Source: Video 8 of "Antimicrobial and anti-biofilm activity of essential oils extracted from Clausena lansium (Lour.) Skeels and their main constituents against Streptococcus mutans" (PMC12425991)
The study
The authors extract essential oils from the leaves, seeds and peels of the plant Clausena lansium, and test the oils and their main constituents on the growth, biofilm formation and virulence gene expression of the dental caries bacterium Streptococcus mutans (strain UA159).

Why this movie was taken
It is one of a series of live recordings comparing blank medium, untreated bacteria and bacteria given each oil at three doses. Here S. mutans in BHI broth is treated with seed oil (EOS) at 1.00 mg/mL, the lowest of its three doses (listed as 1/2MIC). One well of a 96-well plate is filmed in greyscale with an automated live cell imager at 4× magnification; no stain or fluorescent marker is mentioned. The plate was kept at 37°C with 5% CO2. The methods state one image every 30 min for 48 h, but the file has only 72 frames and no printed clock, so the exact time per frame is unsure. Scale bar 2000 µm.

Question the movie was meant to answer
Does S. mutans form a biofilm in the well at this dose of seed oil, and if so, when and how does the well change over time?

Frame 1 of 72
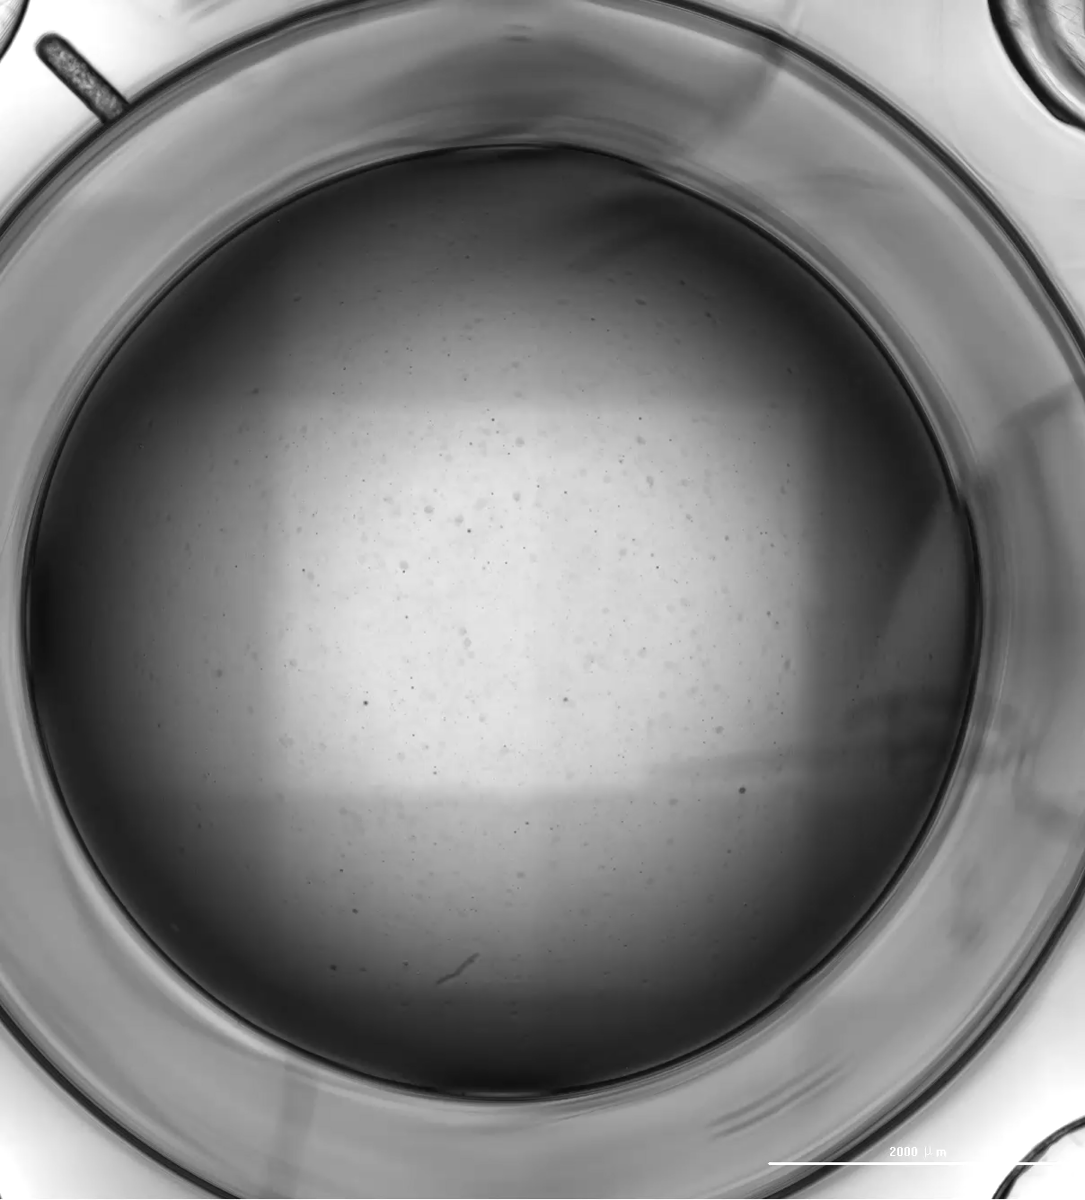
The *Streptococcus mutans* culture is at its starting point: the cells are presumably suspended in the broth, and the well floor carries no visible biofilm. Single cocci, under a micrometre across, are too small to resolve at 4×, so the bacteria will show only once they become dense enough to cloud the medium or build clumps and films that scatter light. Here the broth transmits light evenly across the middle of the well, with no mesh, patches or sediment. The scattered sharp specks and soft, out-of-focus discs are many micrometres wide, far larger than a coccus. Droplets of poorly water-soluble seed oil, clumps of cells, or cells clumped by oil could each explain them. The blank and untreated wells of this series start almost free of them, but so does the well given four times as much seed oil, so oil alone does not account for them.

Normally, *S. mutans* ferments sugars to acid, attaches through surface adhesins, and grows into microcolonies held together by extracellular DNA and glucans, which its glucosyltransferases make when sucrose is present. Seed oils of this plant are mostly the terpenes sabinene, β-phellandrene and 4-terpineol (PMC8490409). In other work, an areca nut essential oil breaks *S. mutans* membranes and inhibits its glucosyltransferases (PMC10494717), and a tea polyphenol at sub-inhibitory doses lowers matrix gene expression (PMC6676744). At a nominal half-MIC, growth may be slowed rather than stopped. The experiment therefore asks whether surviving cells can still settle and assemble a biofilm, and after what delay.

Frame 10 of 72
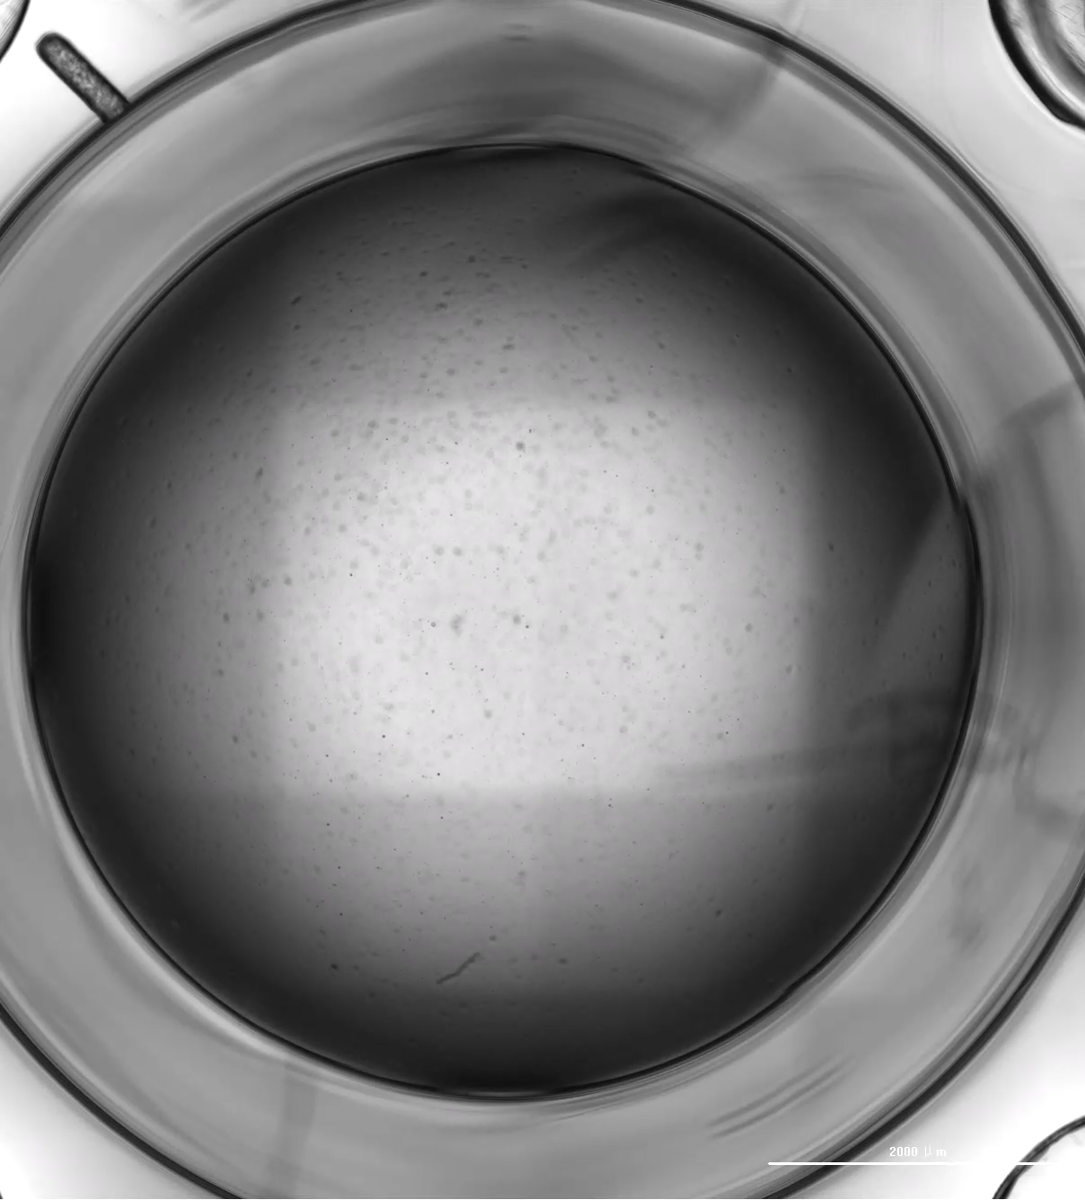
The bacteria have still built no visible biofilm: the well floor has no film or mesh, and the central broth stays as clear as at the start. The population is probably too sparse to cloud the medium. In the untreated well of this series, the broth has already lost more than four fifths of its central light by the same frame, so growth here is strongly held back. The oil is the likely cause, through membrane stress or killing of most cells, provided the two wells received the same inoculum.

What changes is the soft discs, which gradually become more numerous and distinct, by nearly half in the middle of the well and most clearly toward the upper left of the centre. Several keep their positions across successive frames, while many of the sharp specks shift or disappear. The discs are therefore probably held at a surface or interface, and the mobile specks suspended. Condensation on the lid is unlikely, because the blank well shows no such discs. Oil collecting at an interface remains possible, but the well with four times the oil stays almost free of discs, so small clumps of cells, perhaps bound with oil, fit at least as well. The discs stay separate and do not knit together as a maturing biofilm would.

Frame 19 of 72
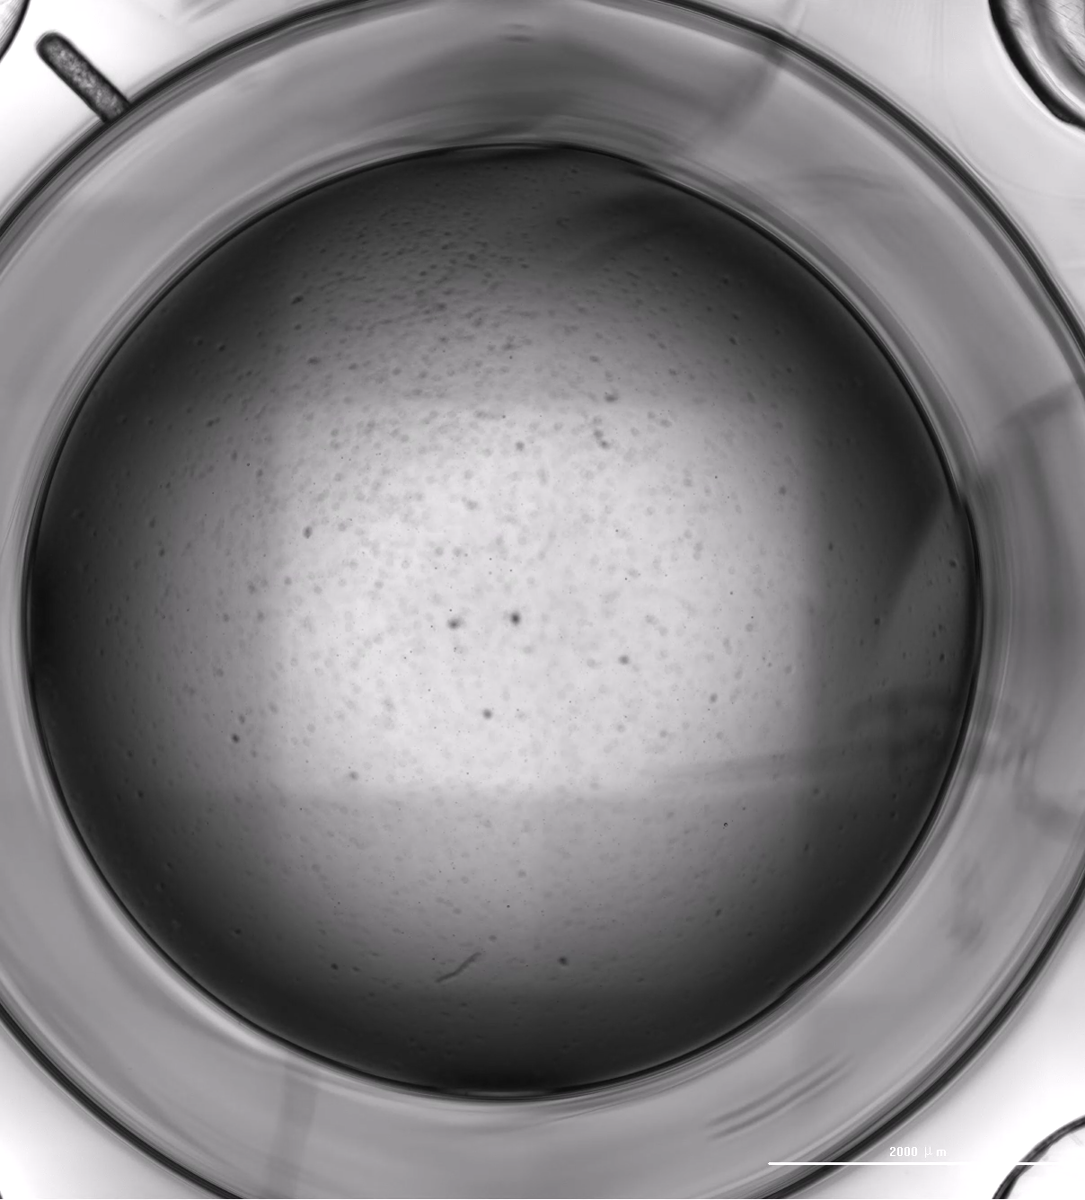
*S. mutans* still forms no visible biofilm: no film or mesh spreads over the well floor, and the central broth is barely dimmer than at the start. The stated interval would make this roughly 9 h, or about 12 h if the frames span all 48 h. The untreated well is almost opaque by the same frame, so growth here is delayed or confined to very few cells. A thin layer of attached cells could still go unseen.

The fixed discs gain contrast gradually. The two near the centre darken without moving and stay about 0.06 mm wide, and a small cluster toward the upper right becomes distinct around frames 15–16, while mobile sharp specks still come and go. Oil collecting and merging at an interface could darken the discs. However, bacterial clumps thickening in place, perhaps on trapped oil, would also darken while staying put, and they now deserve more weight because oil without growth leaves a clear, almost disc-free field in the highest-dose well.

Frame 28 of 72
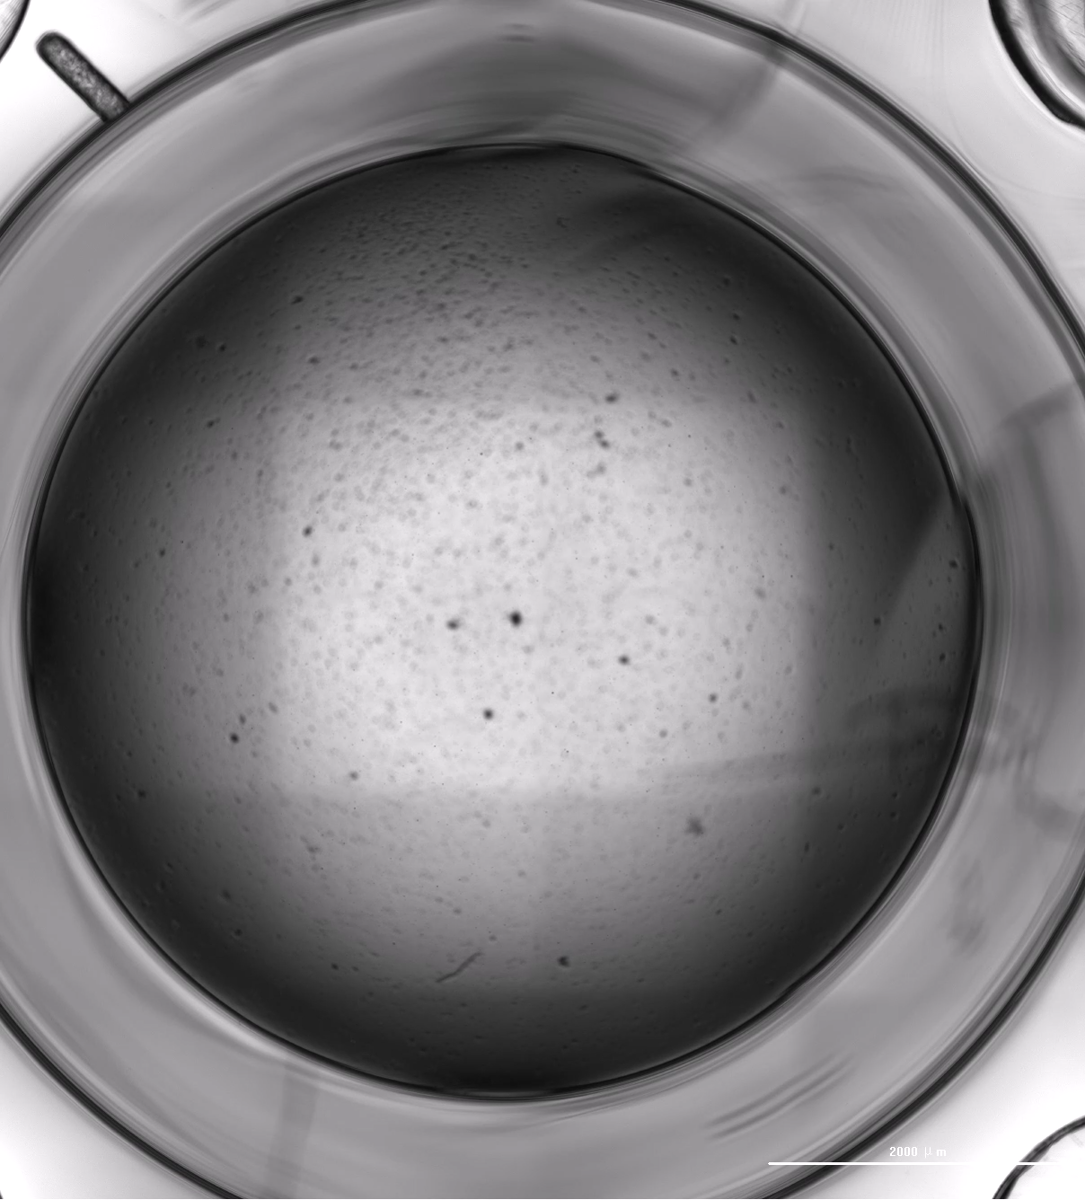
*S. mutans* still builds no continuous biofilm, at about 13.5 h by the stated interval or 18 h if the frames span 48 h. The central broth stays clear and no mesh links the separate discs, so the freely suspended population is probably still sparse, although a thin film of cells could go unseen.

The new event is local. An irregular, lobed patch emerges below and to the right of the centre: it is a barely visible smudge by frames 21–22, then darkens and widens steadily in place to about 0.1 mm at frame 28. By then two or three fainter patches are starting elsewhere, one near the wall at the upper left and one at the upper right. This slow, continuous onset at fixed sites fits a growing bacterial aggregate, held together by adhesins and matrix, better than a clump or group of droplets arriving at an interface. The ragged outline also fits a cluster of cells better than a single round oil droplet.

The established discs keep darkening without moving, most clearly the one nearest the centre, which widens from about 0.06 to 0.075 mm. Slow growth of compact attached clumps or continued oil collection could each explain this.

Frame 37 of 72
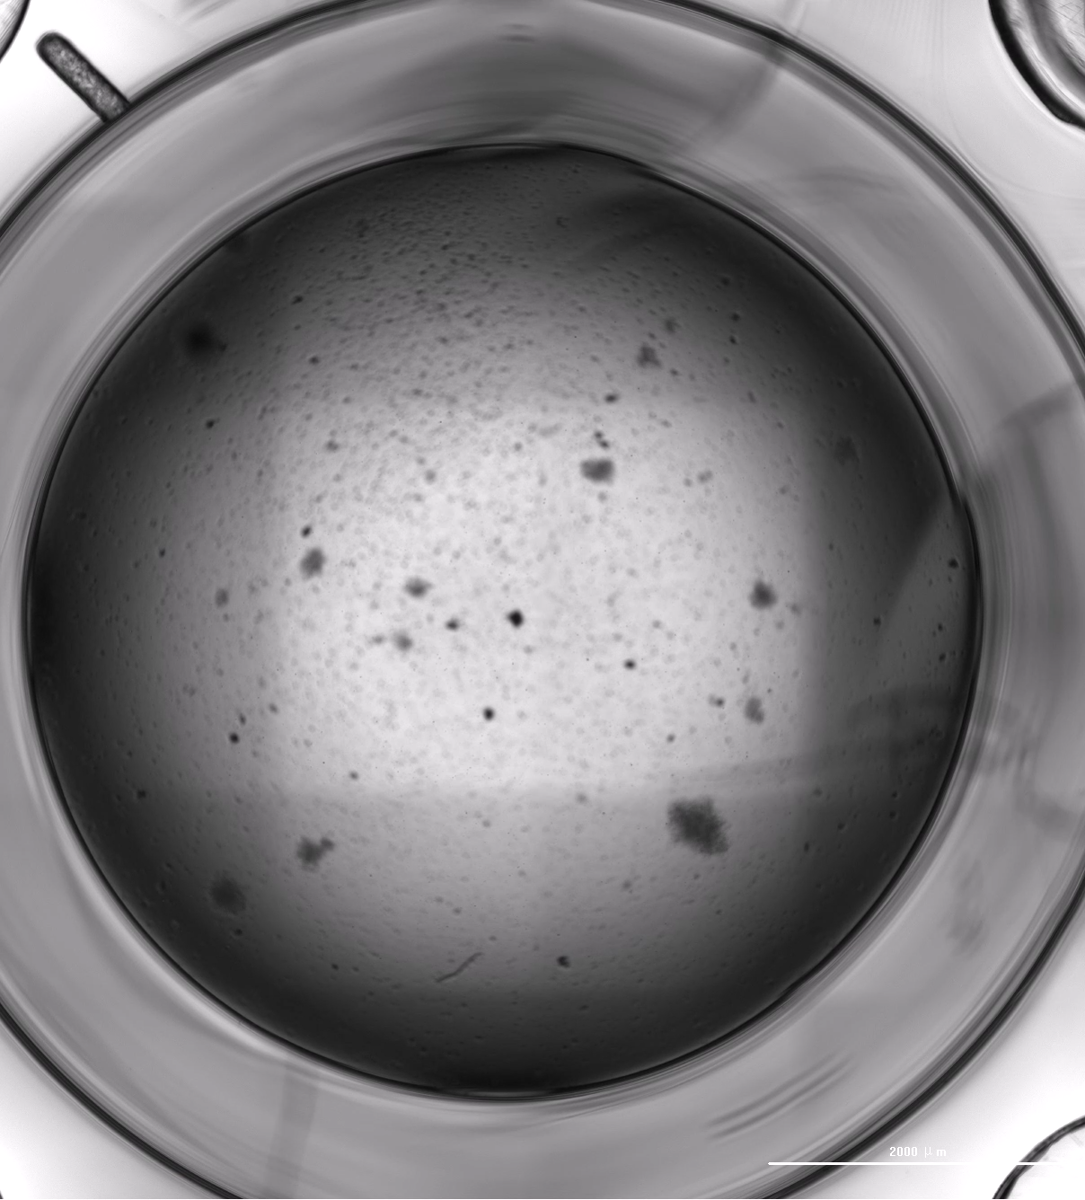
*S. mutans* is now most likely growing as scattered, anchored microcolonies, the first good sign of biofilm formation at this dose. The lobed patch seen at frame 28 stays in place and widens from roughly 0.1 to 0.4 mm, darkening as it thickens. If it grows equally in all directions, its volume rises about 50-fold, between five and six doublings in 4.5–6 h. About ten more ragged patches emerge separately, most of them clear by frame 33, then enlarge without moving. Steady expansion at fixed sites fits division with daughter cells held together by adhesins and matrix; a clump merely arriving looks very unlikely.

The older compact discs change more slowly. The central one widens from about 0.075 to 0.095 mm, roughly doubling its volume, while another hardly changes. They could be dense, slow-growing clumps or oil gathering in place.

The broth between patches stays clear, so few cells seem to grow freely. Probably a small number of survivors, or cells recovering as the volatile oil dissipates, founded these colonies at slightly different times. Without a label, contaminant colonies cannot be excluded. No patches have yet joined into a continuous film.

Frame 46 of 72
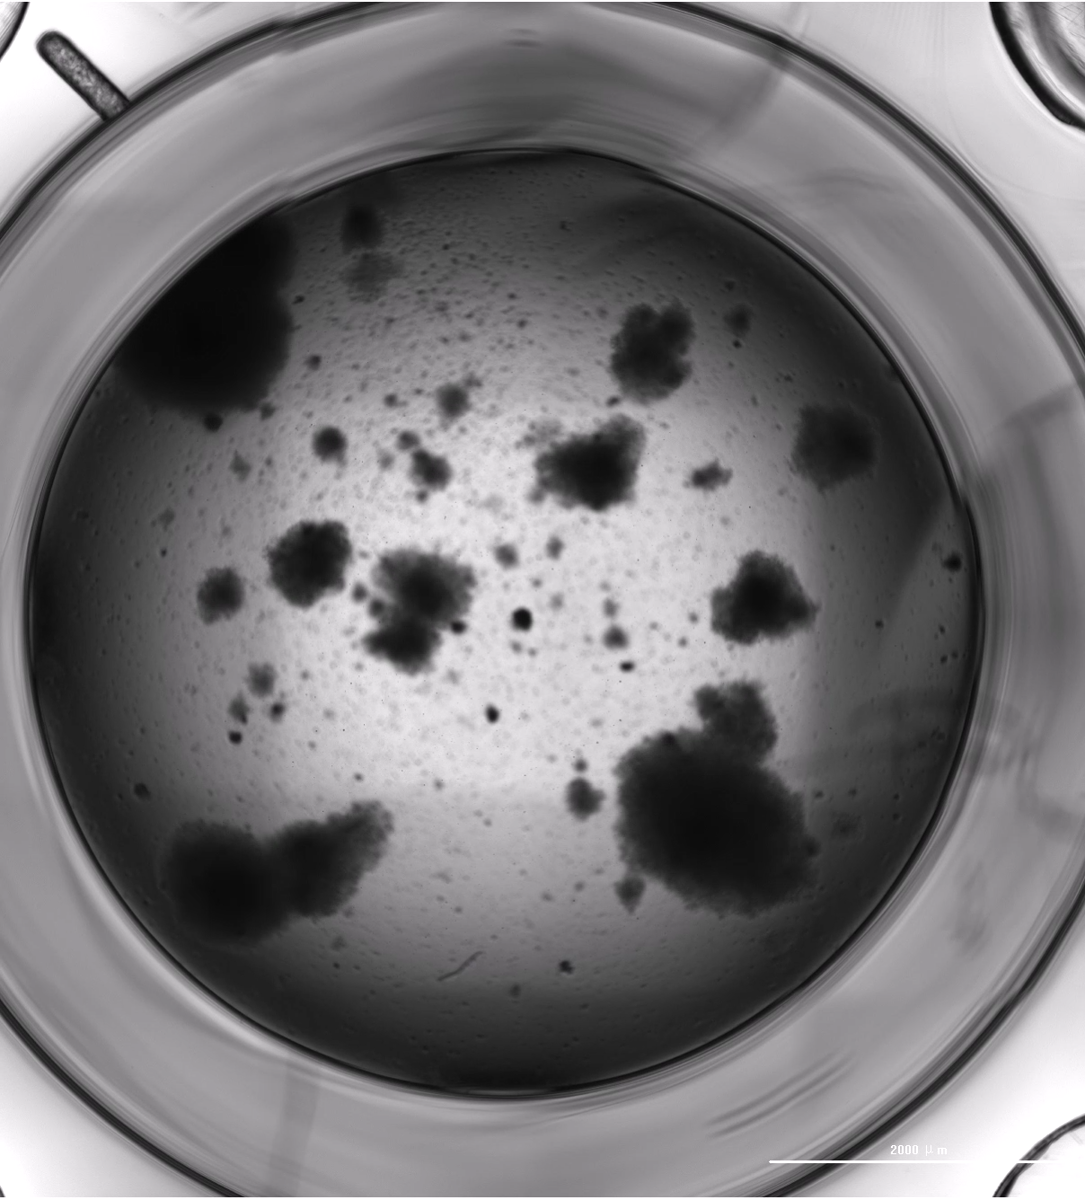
*S. mutans* is now most likely growing rapidly as attached, three-dimensional aggregates, so this dose has delayed and thinned the population without preventing growth in clusters; the untreated well was opaque long before this frame. The largest colony, at the lower right, widens from about 0.4 to 1.3 mm. If it grows equally in all directions, its volume rises roughly 30-fold, about five doublings in 4.5–6 h. That pace is plausible for streptococci dividing in rich broth, with little sign of remaining inhibition. Dense centres and ragged, lobed rims fit daughter cells retained by adhesins and matrix, although a clumping or filamentous contaminant could look similar.

Neighbouring colonies meet at the centre-left, lower left and lower right by about frame 45, joining through expansion rather than migration. Small new clumps also become clear from frame 43; they could be late-growing survivors or cells shed from larger colonies. The broth between stays clear, so most visible growth remains clustered.

The compact central disc also enlarges, from about 0.095 to 0.14 mm, more than tripling its volume, and takes on a blunt, angular outline. Its growth speeds up as the colonies' does, which fits a dense bacterial clump better than a merging oil droplet, though an oil core cannot be excluded.

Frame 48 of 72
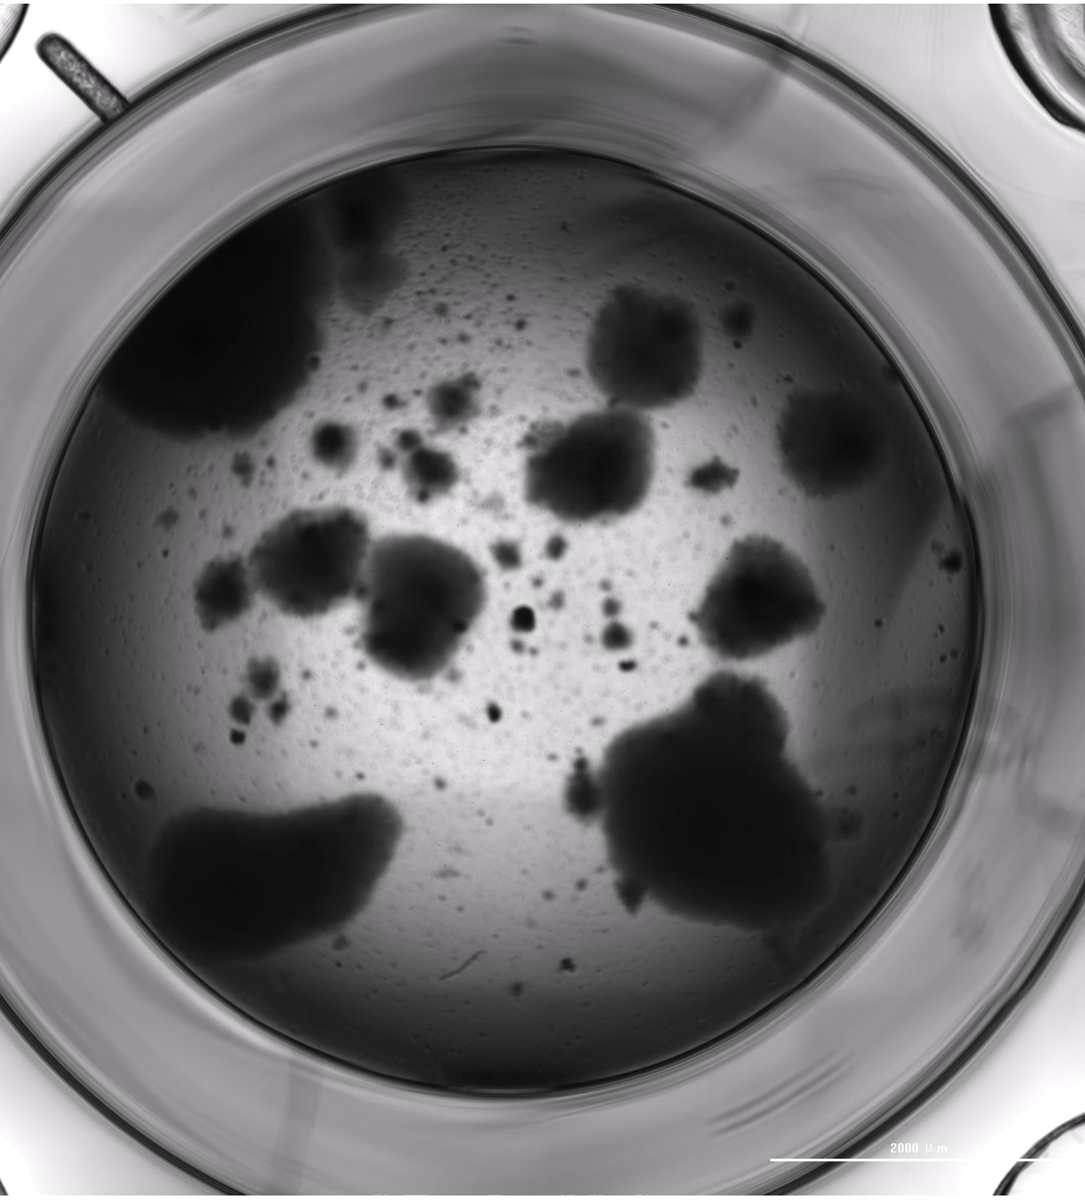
*S. mutans* aggregates are now most likely growing mainly at their outer surfaces and fusing with their neighbours. The largest colony widens from about 1.3 to 1.5 mm, while a mid-sized colony at the upper right goes from about 0.5 to 0.75 mm. The similar advance, roughly 0.1 mm per side in 1–1.3 h, suggests that a well-fed outer layer does most of the dividing, while cells deep inside are probably limited by nutrients or acid.

Growth also fills the clefts between lobes. At the centre-left and lower left, paired colonies become single masses, and ragged rims turn smooth on the larger aggregates, with a paler, probably looser fringe around a dense core. Nearby small specks stay sharp, so this is not simply lost focus. Matrix could bind this new layer, but it is not labelled, and a mould contaminant could also make such a soft fringe.

Small clumps enlarge modestly, and the broth between them stays clear: the biofilm remains patchy.

